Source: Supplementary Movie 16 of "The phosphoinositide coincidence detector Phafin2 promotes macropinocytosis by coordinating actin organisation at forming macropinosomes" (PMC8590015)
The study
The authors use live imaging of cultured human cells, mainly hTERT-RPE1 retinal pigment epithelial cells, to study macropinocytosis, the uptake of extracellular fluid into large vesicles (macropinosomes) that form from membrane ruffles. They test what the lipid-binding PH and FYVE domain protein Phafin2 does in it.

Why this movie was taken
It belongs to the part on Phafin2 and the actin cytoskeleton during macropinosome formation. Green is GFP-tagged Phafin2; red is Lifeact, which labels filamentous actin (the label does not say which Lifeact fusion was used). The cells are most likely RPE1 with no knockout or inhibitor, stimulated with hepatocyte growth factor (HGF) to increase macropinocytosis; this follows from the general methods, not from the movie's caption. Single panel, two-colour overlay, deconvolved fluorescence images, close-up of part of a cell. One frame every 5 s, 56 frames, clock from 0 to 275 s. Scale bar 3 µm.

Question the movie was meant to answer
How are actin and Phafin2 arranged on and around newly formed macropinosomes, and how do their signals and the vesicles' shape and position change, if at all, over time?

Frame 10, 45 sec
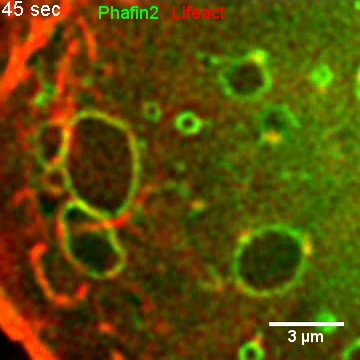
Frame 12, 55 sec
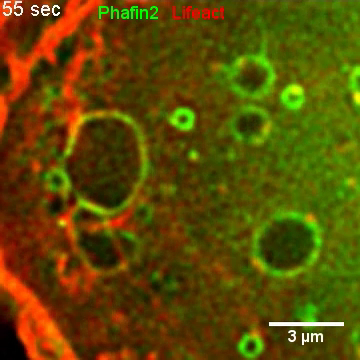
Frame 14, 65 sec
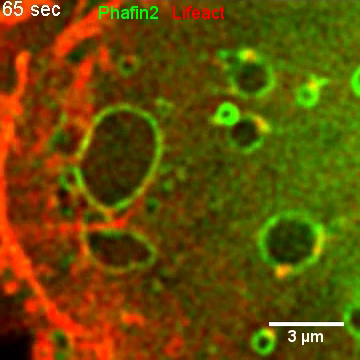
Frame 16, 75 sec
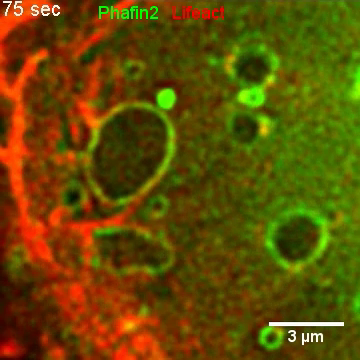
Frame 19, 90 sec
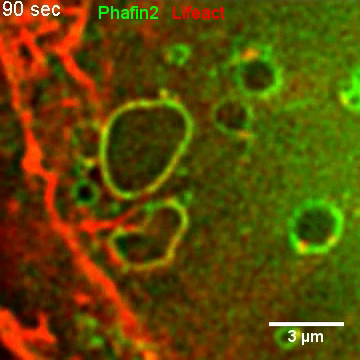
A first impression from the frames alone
The cable that pushes on macropinosomes appears to be a former cell edge converted into an internal actin arc. Frames show a thick Lifeact band bordering empty dark space at 45-65 s. It moves inward and by 85-90 s is a thin continuous cable, now with Lifeact-containing cytoplasm on its outer side and new actin structures farther out. It then breaks into rods beside the vesicles at 100-120 s. Known: in spreading cells, retracting lamellipodial actin can condense into myosin-rich transverse arcs that flow inward. Inference: each edge retraction may send in an arc that compresses and carries in macropinosomes. A dense band bordering dark space recurs at 175-205 s, and one is seen again near the margin at 265-275 s, so this may be repetitive, although three occurrences cannot establish a period.

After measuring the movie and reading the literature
Old cell edge becomes an internal actin cable
In one cell, the thick actin rim left by a retreating edge ended up inside the cell as a cable while a new sheet grew beyond it, and swallowed vesicles moved inward at about the same time, but whether the cable pushes them was not shown.

What could not be tested comes first. Nothing labels myosin II or, in this cell, the membrane; no inhibitor was used; no second cell was filmed fast enough with an actin label in the movies opened. The result is one cell.

The first reader suggested that the cable beside the macropinosomes was formerly the cell edge. The close-up shows only a corner of the margin, but Movie 16 is a crop of Movie 15 (12 of 12 frames match), and Movie 15 shows the whole edge. There the band is the outermost actin at frames 74-77. From frame 79 new lamella grows outside it and the old rim continues inward, then stalls and breaks. Similar sequences occur around frames 25-44 and 102-114: 3 of 3 episodes, with the band at least 4 um inside the contour on 13 of 15 tracked rays. The tracker is biased inward, so the images carry the identity claim. The reader's third event looks like a spike.

The claim that the cable compresses and carries in macropinosomes stays open. The one large vesicle tracked was moving before the cable separated, kept its area, and stayed at least 1.2 um from the ridge. Yet it sped up as the band came in, and its aspect ratio rose to 1.60 as the gap closed. The cable moved about twice as fast as the vesicle, so rigid shared transport is wrong too; a flow that slows inward, or compression of actin between them, would fit. Over the whole movie, neither band strength (p = 0.09) nor edge retraction (p = 0.15) is significantly linked to flow, and only 3 of 6 band peaks coincide with a flow peak.

Two confounds remain. A folding ruffle may form the band (Movie 14). Phafin2 at the plasma membrane itself triggers retraction (Fig. 7, S6), so this Phafin2-GFP cell may retract more than usual. Edge-parallel cables do exist in a cell without Phafin2-GFP (Movie 9), but at 30 s intervals their origin cannot be followed.

The paper reports squeezing and coat gaps; I found no account of the cable's origin in what I read. Arcs made from lamellipodial actin are established. What remains is a clear example in one macropinocytic cell and an untested transport idea. Because the two movies stamp the same frames 3 s and 5 s apart, speeds are uncertain by a factor of 1.7.

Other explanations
1) Ruffle folding back, its base persisting as the cable. FOR: HGF-induced ruffling; diffuse stage; upright ruffles in Movie 14. AGAINST: smooth long contour at frames 74-77. 35%, as a contributor; compatible with a former edge.
2) Phafin2-GFP overexpression drives the retractions. FOR: membrane-recruited Phafin2 triggers retraction (Fig. 7h-i, Supplementary Fig. S6c-d), and Movie 19-20 captions link Phafin2 constructs to retraction. AGAINST: Fig. 7e marks retractions only for Phafin2-deltaC; edge-parallel cables exist in a cell without Phafin2-GFP. Not testable here; 20% as a contributor.
3) A different cable appears as the edge band vanishes. FOR: diffuse stage; inward-biased tracker. AGAINST: continuity in kymographs and frames. 10%.
4) Dark space is out-of-focus cytoplasm or halo. AGAINST: continuous background in the wide field. Under 5%.
5) Periodic oscillator. FOR: band autocorrelation 0.42 at lag 25 frames. AGAINST: unequal spacings (peaks 14, 46 and 53 besides 33, 75 and 102) and one short record. Not established.

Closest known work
Nearest opened: PMC3718327 (review): transverse arcs assemble from short actin bundles made in the lamellipodium and are contractile. Same: edge actin becomes an edge-parallel internal cable. Differs: other cells, no macropinosomes.
PMC4167701 (opened): lamellipodial protrusion-retraction cycles with circumferential fibres assembled where advance stops; topic is filopodial adhesions.
PMC8553091 (opened): model that generates arcs.
PMC8043254 (abstract only): leading-edge retrograde flow moves dorsal cables that position the nucleus; nearest organelle analogue.
PMC4714978 (abstract only): arcs flow inward and fuse.
PMC3646481 (Burnette 2011) and PMC5219974 (Giannone 2007): only as citations; not opened. From memory they describe arc formation in retraction cycles; a lead.
PMC8590015: source, passages read.
LEFT AS NEW: only that such conversions happen beside macropinosomes in one HGF-type RPE1 movie, with inward vesicle movement at about the same time.

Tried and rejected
Retraction versus flow: lag 0 rho -0.13; best +0.51 at +6 frames, not significant after allowing for lag choice. Band versus flow: 0.42 at lag 0 but -0.56 at +12 frames, so the sign depends on lag. First vesicle segmentation took half the lumen; only its ridge positions are kept. The second fails from frame 24, so later shape numbers are unused; the frame-24 outer edge enters the gap and speed fits only. Ridge-to-vesicle gaps use the brightest ridge averaged over rows 150-230, a rough measure. A check's brightest-peak list jumps between structures and is not used. Optical flow recovered a known 3-pixel shift. Movie 1 cannot test this event. An earlier statement that the large vesicle kept its shape and that shared flow was 70% likely is narrowed: elongation begins as the cable nears, and the cable is about twice as fast.

